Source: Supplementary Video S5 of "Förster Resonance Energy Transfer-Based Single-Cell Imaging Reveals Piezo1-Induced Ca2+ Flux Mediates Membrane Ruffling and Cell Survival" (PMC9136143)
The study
The authors use fluorescent biosensors and live imaging of single cultured cells to study Piezo1, a mechanosensitive cation channel permeable to calcium, which they activate with the chemical agonist Yoda1. They examine calcium, signalling proteins and behaviour of the cell membrane.

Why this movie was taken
It is one of seven matching movies (control, Yoda1, Piezo1 knockdown, calcium-free medium, calcium medium, dominant-negative Rac1, dominant-negative RhoA). This is the calcium medium condition: a human MCF-7 breast cancer cell in HBSS with HEPES, 1 mM MgSO4 and 1 mM CaCl2, given 1 µM Yoda1. Cells were kept in 0.5% serum for 6 h before imaging. The cell expresses GFP-tagged cortactin, an actin-associated protein used as a membrane ruffling marker, shown in greyscale (brighter means more GFP-cortactin). Single panel, widefield fluorescence, 37°C. The label "+ Yoda1" is absent in the first frame and present in the last. The printed clock runs from 00:00:00 to 00:31:00, read as h:min:s; about 63 distinct frames, so roughly 30 s apart. No scale bar is visible.

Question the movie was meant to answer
With calcium in the medium, do the cell edge and the GFP-cortactin signal change after Yoda1 is added, and if so how, where and when?

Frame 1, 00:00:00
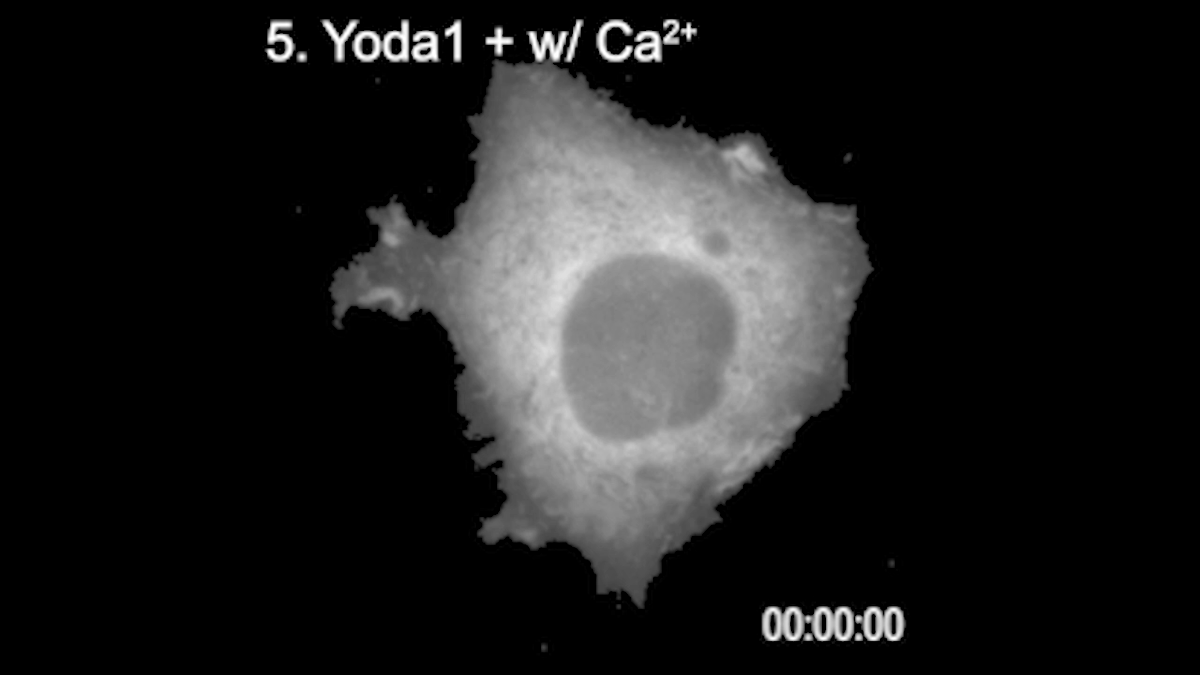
This MCF-7 cell is resting before Yoda1, with most of its cortactin held in the cytoplasm and only a few patches of edge showing signs of active actin assembly. Cortactin binds Arp2/3 and stabilises branched actin (PMC11102864), so where Rac1 drives that network against the membrane, cortactin gathers and the edge lifts into ruffles. Piezo1 normally opens under membrane tension and admits calcium; Yoda1 favours its open state without an applied force. With 1 mM calcium outside, the experiment asks whether that entry is enough to remodel the edge, presumably through Rac1 and other GTPases tested in the sister movies.

The cell is well spread and angular, with pointed corners and short spikes that are probably adhesion sites and retraction remnants. GFP-cortactin is diffuse and largely kept out of the nucleus; its brightness around the nucleus probably reflects thicker cytoplasm in widefield rather than recruitment. Cortactin is concentrated in a curved band and a small spot in the narrow lobe on one flank, in a patch on the opposite shoulder, and in streaks along the lower flank, which all look like small ruffles. Such limited activity fits 6 h in low serum, which generally lowers growth-factor drive to Rac1. One frame cannot show whether these patches are moving, but they are the baseline against which any new ruffling must be judged.

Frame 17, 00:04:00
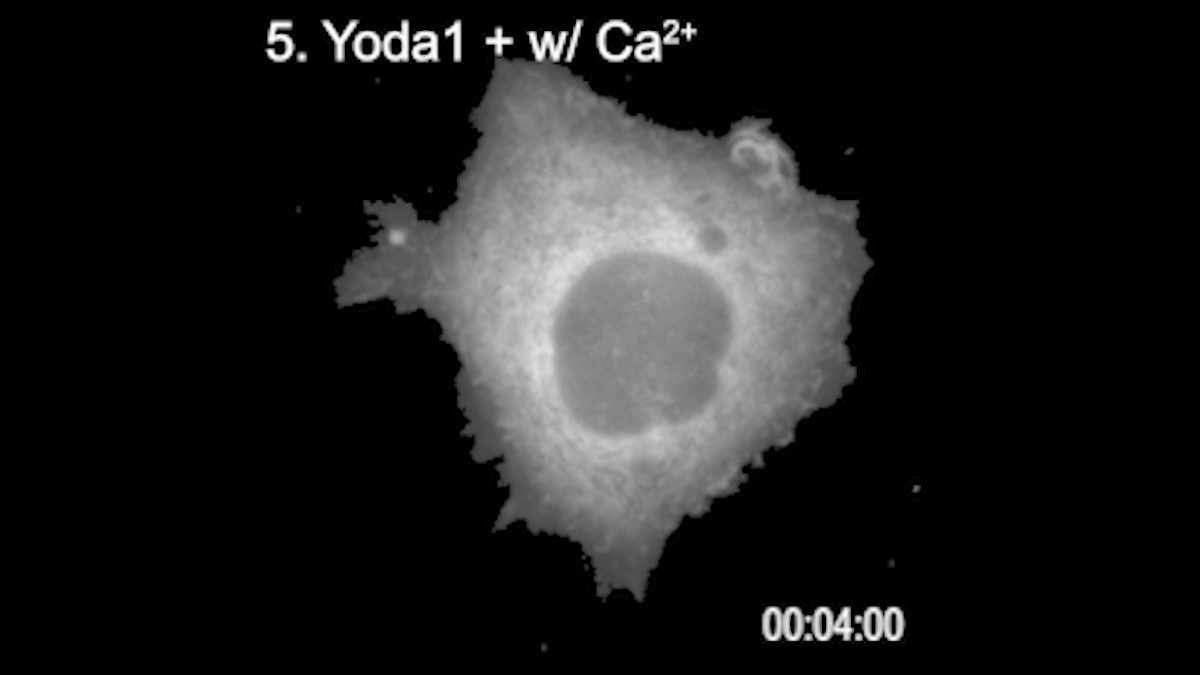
Before any "+ Yoda1" label appears, the cell is already ruffling spontaneously, in local bursts that rise and fade within minutes. At the shoulder, the cortactin patch persists and the membrane pushes slightly outward, while cortactin reorganises from a compact patch into branching ridges and, by 3 to 4 min, a curled, ring-like fold. That is probably a dorsal ruffle closing on itself, perhaps a macropinocytic cup, although no internalised vesicle can be traced to it.

Elsewhere the cortactin is transient. The curved band in the narrow lobe is lost by about 2 min, leaving a compact spot, while the streaks on the lower flank build into ridges that peak near 2:30 and then subside. A thin cortactin line also appears briefly along the edge between the upper corner and the shoulder near 3:00. Such turnover fits small pockets of residual Rac1–Arp2/3 activity that assemble and dismantle branched actin, without a cell-wide signal. The cell's overall outline barely changes, its area staying within about 2%. Low serum has therefore not silenced the edge, so a Yoda1 response must exceed these bursts in extent or duration.

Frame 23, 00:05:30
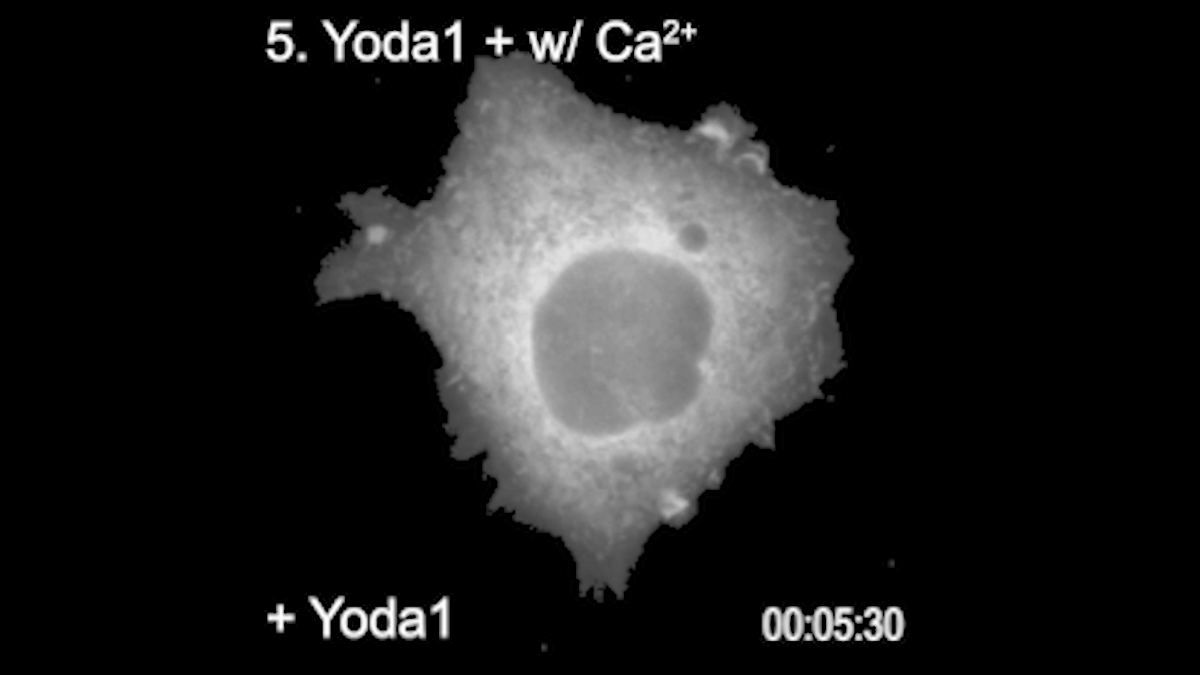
Yoda1 is now present, but in its first half minute the cell mostly continues its local ruffling, with no clear cell-wide response yet. On the lower flank, cortactin gathers into a small ring at 4:30, before the label, then grows into a bright fold on a bulging edge by 5:30. Its early start argues against Yoda1 as the trigger, though calcium entry could be strengthening it. At the shoulder, the curled fold resolves into a bright outer patch and a separate small arc, consistent with continued Arp2/3 network turnover.

Short cortactin streaks become clearer in the thin periphery, including the opposite flank, where they are already faint at 4:30, and a nearby spike shortens. These could be small dorsal folds or early wider recruitment; sharper focus may explain some of the mottling. Piezo1 could admit calcium within seconds, but GTPase signalling and actin assembly would probably lag. The whole cell's displacement at 5:30 looks like a stage shift, not migration.

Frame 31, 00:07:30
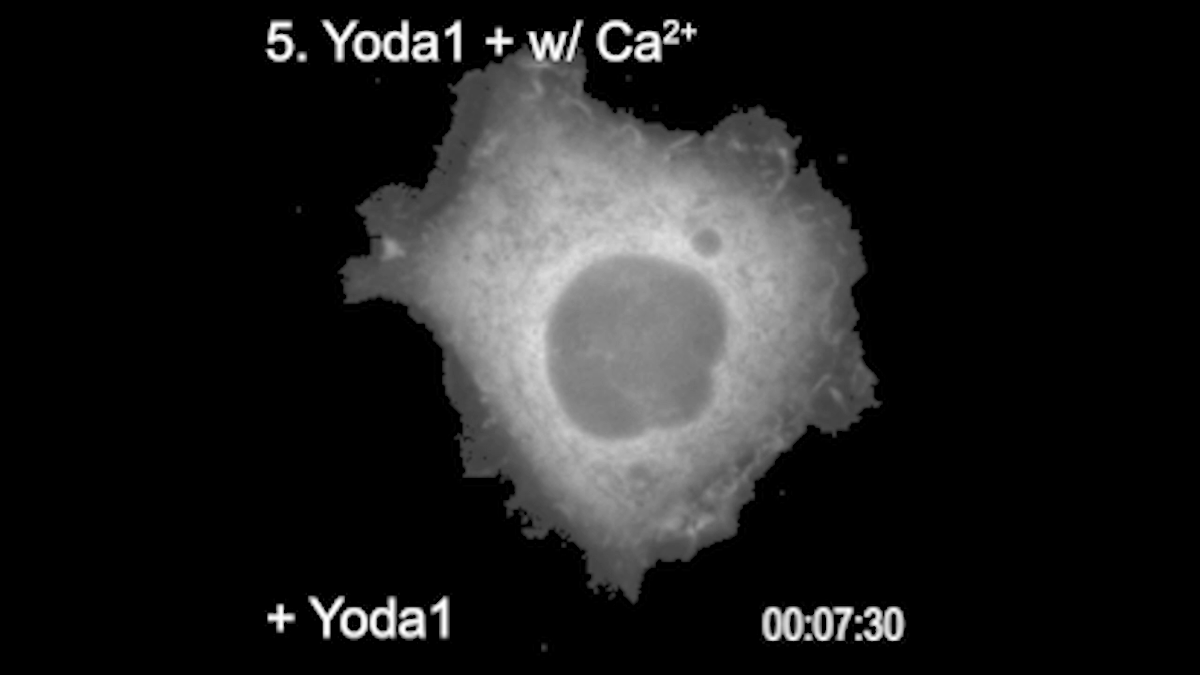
The cell has now shifted from local bursts to protrusion along roughly half of its perimeter, the first response clearly beyond the baseline. Little changes until 6:30; by 7:00 the lower flank and opposite edge are advancing, and by 7:30 thin, dim sheets have also spread from the shoulder, the upper corner and the flank below the narrow lobe, leaving the cell's area about 9% above its resting value. They extend relative to the nucleus, so stage drift cannot explain them. The narrow lobe itself shortens slightly.

Cortactin redistributes as the edge advances: the compact folds at the shoulder and lower flank break up into fine arcs and short streaks across the thin periphery. The sheets look dim probably because they hold little cytoplasm, so low brightness does not mean that cortactin is absent.

A lag of roughly two minutes after Yoda1, then rapid spreading, fits calcium entry through Piezo1 acting via GTPases such as Rac1 to drive Arp2/3 assembly. This cell alone cannot establish that pathway, and the link is not universal: in EGF-stimulated A431 cells, Yoda1 instead blocks Rac1 activation and ruffling (PMC9012786).

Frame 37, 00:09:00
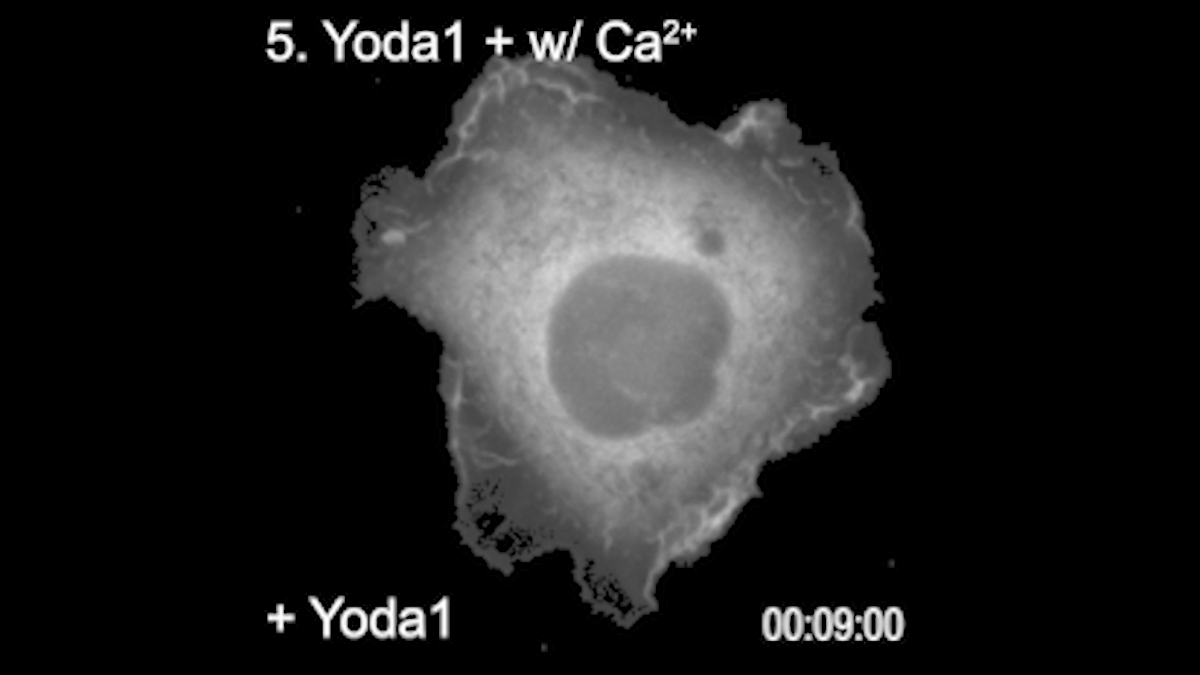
The cell is still spreading while it adds ruffles: its area climbs from about 9% to about 20% above rest, fastest up to 8:00 and at roughly half that pace afterwards, as cortactin-rich folds rise around much of its margin. The advance now involves more than four-fifths of the perimeter. On the lower flank the streaks fuse into a thick ridge by 8:00 to 8:30, while the upper corner gains a line of cortactin at 8:00 and the shoulder gains arcs. By 9:00 a thin line of cortactin also edges the flank below the narrow lobe, where the sheet has grown most. Breaking up of the earlier folds was therefore brief.

Arp2/3 networks are probably pushing membrane up as well as outward, perhaps where the sheet adheres too weakly to keep extending. Folding stacks membrane and can brighten widefield signal, but the narrow ridges also fit real cortactin recruitment.

The cell fills the cleft in the narrow lobe and the hollow beside the lower flank, so its outline becomes rounder, although the lobe's tip draws back slightly. The speckled gaps in the thinnest sheets are probably signal below the display cutoff, not holes. This breadth fits sustained, cell-wide Rac1 activity, which is not measured here.

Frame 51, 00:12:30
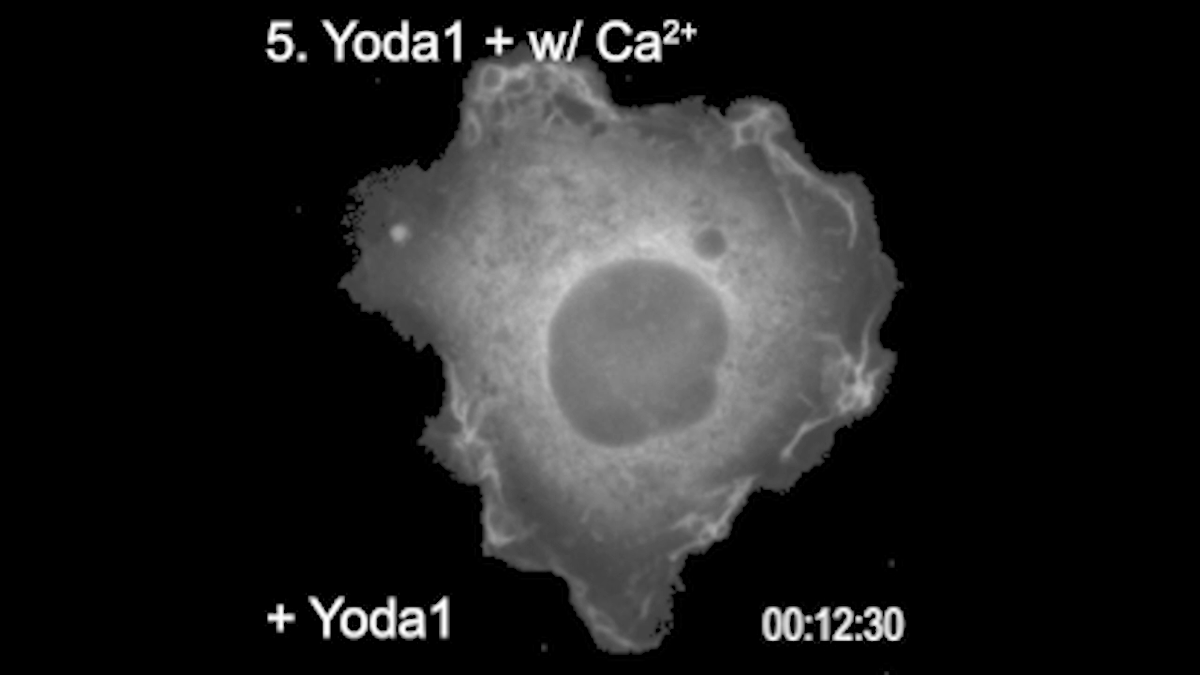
The cell is now in sustained, cycling ruffling: net spreading pauses from about 9:30 to 11:00, at roughly 24% above resting area, while cortactin-rich folds rise, link up and draw together and new thin membrane pushes out beyond them. On the flank below the narrow lobe, the thin cortactin line splits into strands at 9:30, becomes a chain of loops by 10:30 to 11:00, then gathers into knots by 12:00, and a fresh sheet bulges past them by 12:30.

The upper corner builds a similar mesh around a dark, irregular pocket that is clear by 10:30. At the shoulder a small, round cortactin ring forms at 11:30 to 12:00 and stays closed to 12:30. Both are probably intersecting dorsal folds or macropinocytic cups, but neither has yet left the folds.

Near the shoulder, cortactin lines the margin almost continuously at 10:00, then lies inside it as the edge advances. This fits repeated Arp2/3 assembly at the front with older ruffles moving or being left behind. The straight edges and pointed lower tip at 10:00 suggest membrane tension between adhesions; the tip then broadens. The response remains uneven: the narrow lobe widens with little ruffling, keeping its compact spot. The activity now far outlasts the baseline bursts.

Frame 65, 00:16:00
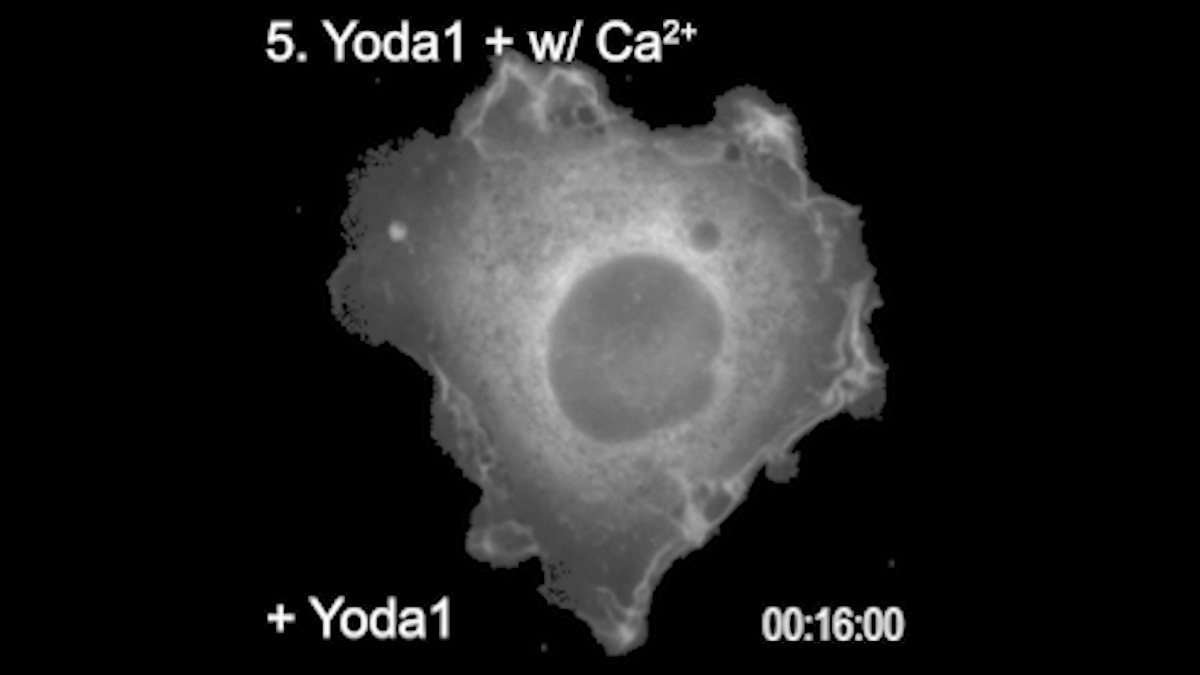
The cell's margin is now splitting into two behaviours: the most ruffled stretches stall or draw in, while the quiet narrow lobe keeps spreading. From the shoulder down that side, separate folds join into a nearly continuous cortactin line by 13:30, become a chain of loops by 14:00 to 14:30, then break into arcs as the edge turns scalloped. The margin hollows between upper corner and shoulder, the lower flank straightens and the lower tip narrows. RhoA-driven contraction between adhesions could explain this, as could weakly attached sheets folding back. The narrow lobe fills the gap toward the upper corner with a thin sheet bearing few ruffles, so spreading and ruffling can be uncoupled locally.

Folds also appear to be closing into compartments at three sites. The small cortactin ring at the shoulder can be followed frame to frame as it moves inward, loses its cortactin border and becomes a round, cortactin-poor compartment by 16:00. On the lower flank, a sheet that bulges out at 14:00 is enclosed by cortactin at 14:30, leaving an elongated dark pocket that is joined by a second by 16:00. At the upper corner, the large irregular pocket gives way to small round ones by 15:30. These look like macropinocytic cups becoming macropinosomes, although without a fluid tracer, uptake remains unproven.

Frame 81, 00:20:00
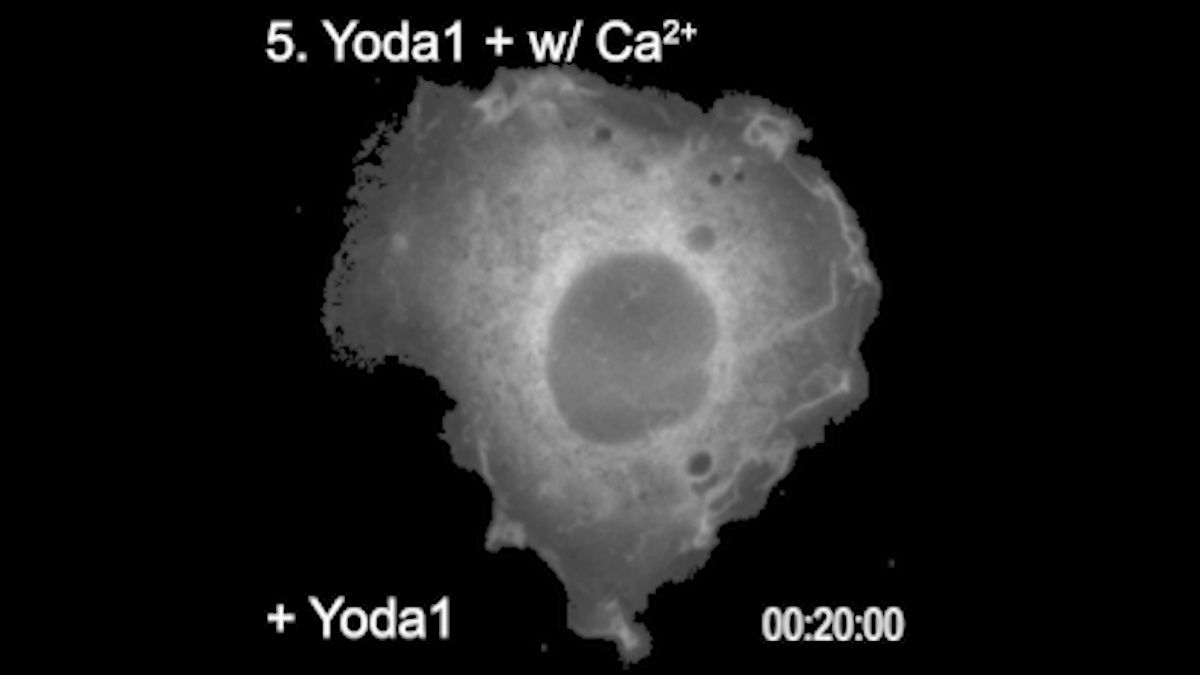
The stalled margin is protruding again, so the pause was a phase of the edge cycle rather than the end of the response. The hollow between upper corner and shoulder fills with a thin sheet by 18:00 to 18:30, and the scalloped side below the shoulder rounds outward, lined with cortactin by 19:00 to 20:00. Local shifts between Rac1-driven protrusion and RhoA-driven contraction could produce this alternation. The flank below the narrow lobe instead draws in and its ruffles collapse into a small knot.

The lower flank's paired pockets, the strongest macropinosome candidates so far, enlarge and leave the margin by 18:00; from 19:00 the inner one becomes sharply round while its partner flattens. The shoulder compartment moves inward and shrinks by about a quarter in diameter, and a second appears beside it by 18:00. At the upper corner, two small round compartments meet at 16:30 and a single larger one is there at 17:00, probably through fusion; it persists. All probably formed as cups closed, although uptake remains unproven.

The narrow lobe's long-lived cortactin spot fades by 20:00, perhaps through disassembly or loss of focus. A long, bent cortactin line reaching inward from the opposite flank is probably a dorsal fold.

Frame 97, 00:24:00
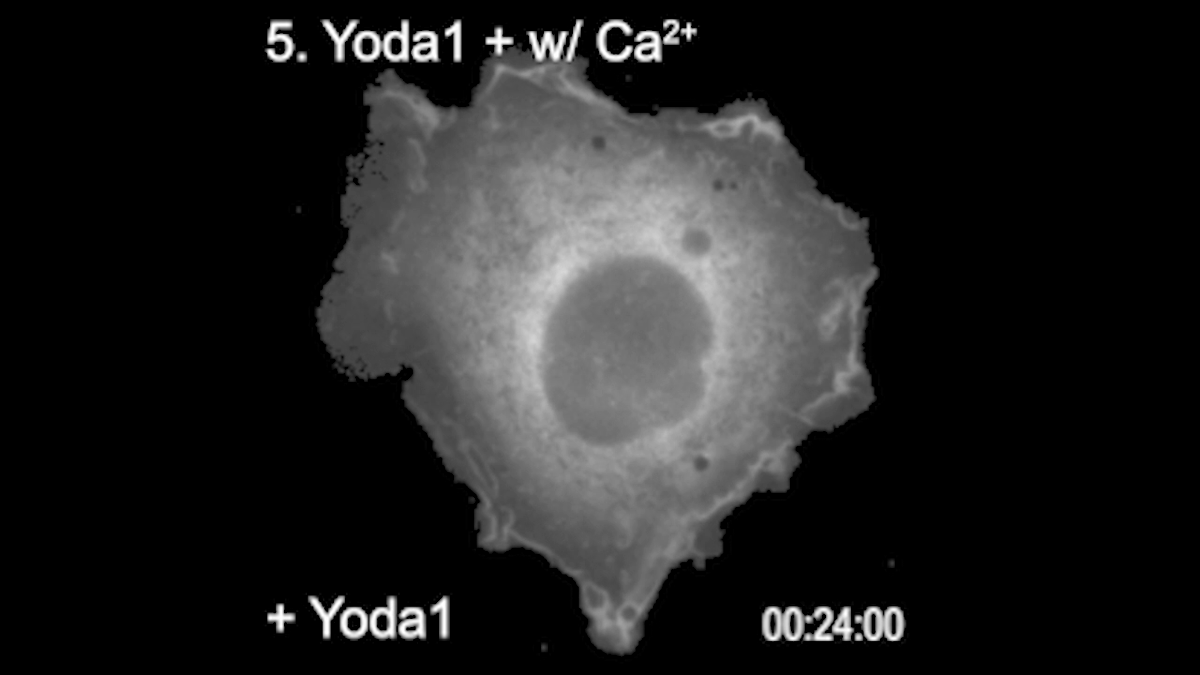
The cell is still remodelling nearly 20 minutes after Yoda1, but its smooth arcs are giving way to a more angular outline. Below the shoulder, the nearly continuous cortactin line lasts to 21:00, then breaks into rings and streaks by 22:00 to 23:00 as the margin hollows behind the shoulder. The long inward line joins this margin and is gone by 22:00, which supports a transient dorsal fold rather than a stable actin cable. The lower flank draws straight and the tip narrows, consistent with contraction between adhesions, before small sheets emerge beyond the flank's cortactin ridge by 24:00.

Protrusion moves elsewhere: a cortactin-rich projection grows between the narrow lobe and upper corner, while the flank below the lobe advances again.

The lower-flank compartment loses about a third of its diameter by 21:00, as its surrounding folds collapse, and then holds its size. Its contrast hardly changes, so real shrinkage is likelier than defocus; in macrophages, macropinosomes shrink as ions and water leave them (PMC9203271). Its flattened partner is lost. The compartments near the shoulder and upper corner persist.

